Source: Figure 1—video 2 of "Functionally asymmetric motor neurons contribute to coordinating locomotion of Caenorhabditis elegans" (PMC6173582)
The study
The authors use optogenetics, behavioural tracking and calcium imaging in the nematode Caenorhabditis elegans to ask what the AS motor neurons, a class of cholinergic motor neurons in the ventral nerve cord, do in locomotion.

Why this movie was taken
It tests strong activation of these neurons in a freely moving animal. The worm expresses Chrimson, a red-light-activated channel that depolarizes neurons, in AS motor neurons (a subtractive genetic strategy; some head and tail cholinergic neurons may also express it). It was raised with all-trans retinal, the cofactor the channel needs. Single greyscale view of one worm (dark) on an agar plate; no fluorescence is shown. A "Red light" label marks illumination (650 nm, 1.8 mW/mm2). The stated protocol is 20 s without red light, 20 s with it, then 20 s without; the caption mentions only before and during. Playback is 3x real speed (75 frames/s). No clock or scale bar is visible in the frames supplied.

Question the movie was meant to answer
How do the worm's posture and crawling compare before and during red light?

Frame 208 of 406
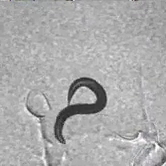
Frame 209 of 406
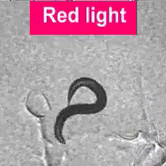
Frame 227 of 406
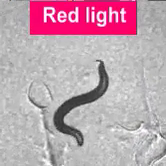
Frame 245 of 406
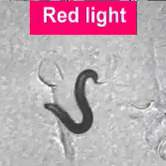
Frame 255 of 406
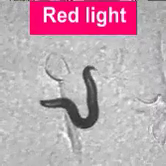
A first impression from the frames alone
Shortening may be concentrated at the body ends, with the tail drawn into a blunt stub and thin spike. Seen: the tail is a long smooth taper at frame 220, but at frames 227-245 it is a blunt end carrying a thin whisker; the head also looks blunter at frames 243-255 than at frame 58. Notes put overall shortening at about 6-8%. Established knowledge: activating cholinergic neurons contracts body-wall muscle and shortens worms. Inference: a change largest at the ends would point to head and tail cholinergic cells expressing Chrimson, or to local tail muscle contraction, rather than to uniform AS drive along the cord. Brighter illumination could also erase the pale thin tail and mimic part of the change.

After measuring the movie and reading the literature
Lit worm shortens, but tail is not special
In the one worm filmed, red light shortened the whole body by about 7%; the trunk shortened too, the tail no more than the trunk, the head perhaps more, and the thin bent tail tip was also seen before the light.

The tests that would decide this could not be run: no second Chrimson worm and no no-retinal worm was supplied, and the worm is only about 130 pixels long. Everything below is one worm and one light onset.

The first reader saw the tail become a blunt stub with a thin whisker soon after red light, and suspected that shortening is concentrated at the body ends. The stub and whisker are there at frames 221-255. The worm shortens from 132 to 122 pixels, beginning when the agar brightens at about frame 219, at four of four thresholds.

Two landmarks in the gut divide the body. At frames 227-245 the trunk is 5.6% shorter, the tail 5.4% and the head 14.6%. The tail never clearly exceeds the trunk in any of five windows, and is unchanged in the first four frames. The head exceeds the trunk in all five, so head and tail together do lose more than the trunk, by 4.5 percentage points (interval 1.8 to 9.5). The reader was therefore partly right about the head and not supported about the tail. Simulated blur shortens the tail segment as much as was measured, but moves the head landmark only 0.4 of its 3 pixels. The head edge is soft and stays shifted when the trunk recovers, so sliding of the gut remains possible.

The hook is not specific to light. The tip is kinked in 37 of 131 frames before light and 59 of 175 during it. Two pre-light runs show the same stub by eye, and a histamine-treated worm without light shows hooked tips in 2 of 32 sampled frames. Kink angle follows sideways tail motion, with correlations of -0.62 and -0.53 that survive a circular-shift test. Some windows do not fit, with large kinks at low sideways speed and the reverse. Dragging of the spike is inferred, not shown.

The paper already reports Chrimson shortening of about 6%, absent without retinal, and ChR2 shortening in Figure 1. Local ChR2 illumination works best from the anterior and hardly from the posterior, which argues against a tail origin and offers an ordinary reason for a head excess. It also admits expression in head and tail cholinergic cells, which this movie cannot separate. What remains new is only that provisional head excess. Interest is low.

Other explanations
A. Local tail contraction. For: stub forms within about 2-8 frames of onset; later tail medians are negative in 3 of 5 windows. Against: +0.4% at onset, tail never clearly exceeds trunk, same shape pre-light; posterior-only ChR2 illumination barely shortens worms. Wide tail CIs do not exclude a few percent. 0.12.
B. Brightness or focus. For: brightness step; edges slightly softer under light (1.25-1.3 vs 1.1-1.2 px); simulated haze plus blur shortens the tail segment by 1.7 px, as much as the 1.4 px measured, and length by 1.5 px. So the tail change may be wholly optical. Against as the main cause: affine brightening changes nothing, length falls about 9 px, trunk landmarks inside the worm move 4.7 px, and the paper's no-retinal group (n=24) does not shorten. Main cause 0.04; contributor to tail appearance 0.5.
C. Extra head shortening, by head cholinergic cells or anterior AS drive. For: 5 of 5 windows; the landmark used moves only 0.4 px in the blur test, against 3 px measured (a fixed-level version moves 1.5 px); anterior illumination shortens worms most. Against: one worm, about 20 px long segment, soft edge, does not recover with length, gut could slide forward. Real extra head shortening 0.45; cause unseparated.
D. Splice or decode artefact. Isolated duplicate frames only. 0.01.

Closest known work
Nearest: PMC6173582 (opened; the source). Same: whole-worm shortening under AS::Chrimson with no-retinal control, and strongest shortening from anterior illumination. Differs: it measures whole length, so it says where drive is effective, not which tissue shortens. PMC4731793 (opened; passages on length, head and tail only): optogenetic contraction measured as body size and curvature; no segment strain in those passages. PMC11317515: not opened, abstract opening only. Left as new: only a provisional head excess in one worm. Four searches found no segment-wise strain or tail-spike study; that is weak evidence of absence.

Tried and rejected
My first draft said shortening was not concentrated at the ends and that blur explained much of the head shift; both were too strong. Taken together the ends do lose more, through the head, and the head landmark used moves only 0.4 px in the blur test. Frame-independent bootstrap intervals were replaced by block bootstrap. Unnormalised thresholds and skeleton end-taper were too sensitive to brightness and hooking. The gut outer edge gave a trunk change of -11 to +2% and was unstable. Reversal at onset rejected: motion stays forward. Whiskers at 312-405 may be largely agar groove, so some lit hook runs are uncertain. The ChR2 movie shows no clear shortening (74-79 px), although the paper's group mean falls about 4%; at that size 3 px is within the scatter.

